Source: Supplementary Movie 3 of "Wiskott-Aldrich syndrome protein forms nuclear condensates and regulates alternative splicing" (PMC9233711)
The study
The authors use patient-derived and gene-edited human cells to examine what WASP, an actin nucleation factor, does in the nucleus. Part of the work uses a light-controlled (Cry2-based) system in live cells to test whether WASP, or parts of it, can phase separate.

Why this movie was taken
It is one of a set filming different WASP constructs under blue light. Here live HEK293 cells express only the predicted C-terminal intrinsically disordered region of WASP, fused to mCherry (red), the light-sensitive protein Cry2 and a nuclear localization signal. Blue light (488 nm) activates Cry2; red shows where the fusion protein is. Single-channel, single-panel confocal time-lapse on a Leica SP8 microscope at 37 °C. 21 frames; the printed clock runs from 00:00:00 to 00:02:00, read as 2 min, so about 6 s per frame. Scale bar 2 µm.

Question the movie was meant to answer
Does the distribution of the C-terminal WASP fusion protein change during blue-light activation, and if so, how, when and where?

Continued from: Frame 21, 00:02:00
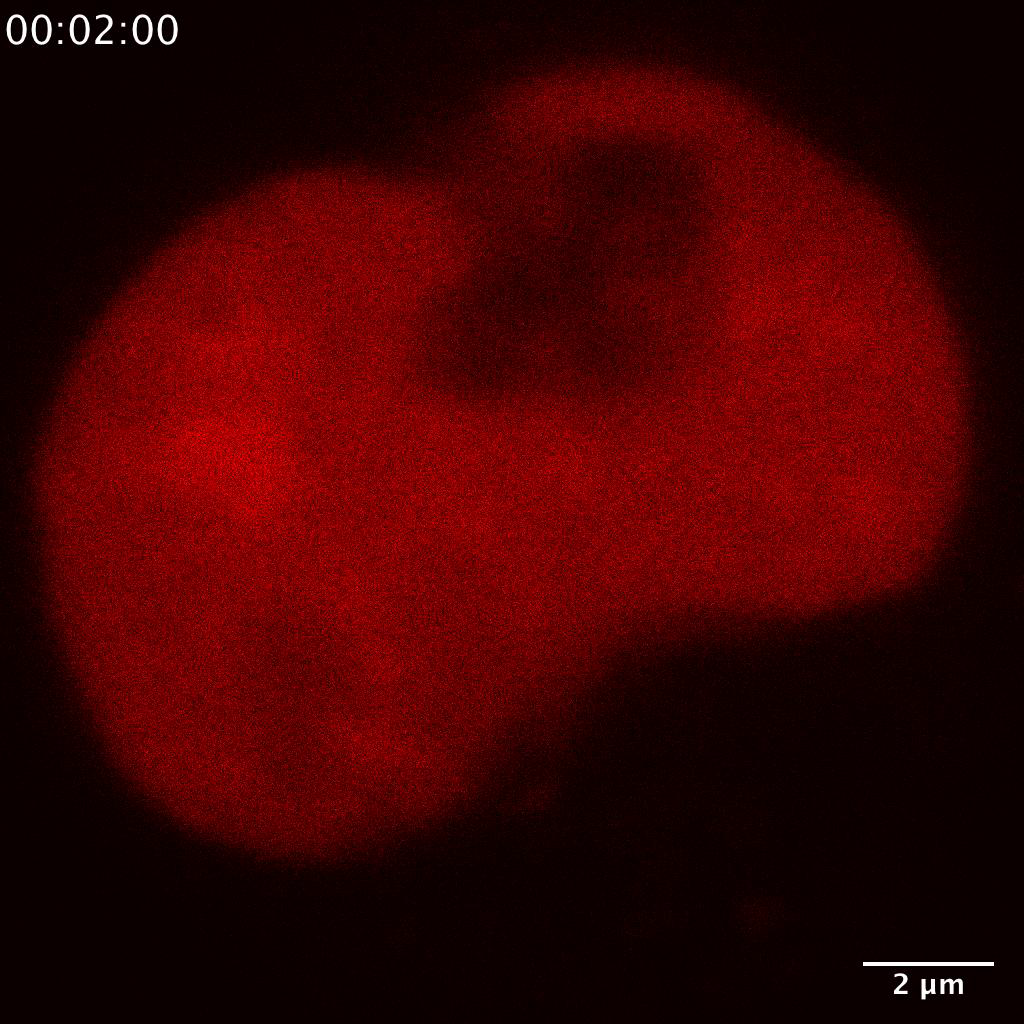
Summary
WASP's C-terminal disordered region, joined to mCherry, Cry2 and a nuclear localization signal, is imported into the HEK293 nucleus. In other optoDroplet work, blue light makes Cry2 self-associate within seconds, and chains with enough weak mutual contacts then grow into visible condensates; a Med1 disordered region did so within 30 s, whereas mCherry-Cry2 alone formed none in 90 s (PMC8597291). Here the fusion protein was dispersed through the nucleoplasm at 00:00:00 and remained so until 00:02:00, without compact foci or a depleted background around any. Its signal dimmed by about a fifth, probably through bleaching. A broad, richer area in the left lobe persisted with blurred edges, and a patch near the lower right margin faded and returned, so neither grew like a condensate. The fusion stayed depleted from a large territory, probably nucleoli beside an envelope fold. That territory looked more divided at 00:01:24 and continuous again by 00:01:42, probably because the optical section changed. The nucleus moved about 0.7 µm one way, mostly within 18 s, then reversed after 00:00:36 while turning by about 7° overall. Most likely, this region's contacts were too weak to condense at this concentration.

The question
Apart from the overall dimming, the fusion protein's distribution did not detectably change in a way attributable to blue light. It remained diffuse in the nucleoplasm and depleted from the same territory in all 21 frames. Local differences followed nuclear movement and probable focus changes. The movie clearly answers the descriptive question for this cell: no visible condensates formed within two minutes. The same study's other movies sharpen this: optoWASP formed dozens of nuclear foci within 3 s and over a hundred by 6 s, while the N-terminal disordered region formed no comparable droplets in four minutes. Neither disordered region therefore reproduced what optoWASP did. The question of whether the C-terminal region can phase separate is only partly answered, because this is one cell at one unmeasured concentration, has no internal proof of Cry2 activation, and cannot resolve small oligomers. Comparison at measured, matched expression and illumination is needed.

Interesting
The fusion protein is depleted from a large territory throughout. This could mean that nucleoli exclude it, or that an envelope fold displaces nucleoplasm. I am moderately confident that nucleoli contribute. Nucleolin or fibrillarin and lamin markers in z-stacks would separate these explanations, while Cry2-mCherry-NLS alone would show whether the WASP region matters.

The right lobe rises by about 1.1–1.5 µm over the recording, against 0.1–0.4 µm for the left, and the outline and interior turn together by about 7° with only a few percent change in shape. In-plane rotation is therefore the main component, with some tilt or deformation possible; cytoskeletal forces are a guess. Fast 3D imaging with lamin and stage markers, with and without actin or microtubule inhibitors, could test this.

A faint mCherry patch stays beside the nuclear underside and largely moves with it from 00:00:00 to 00:02:00. It could be a small nuclear protrusion, a micronucleus or a perinuclear vesicle. My confidence in its identity is low; DNA, lamin and lysosome markers in z-stacks would distinguish them.

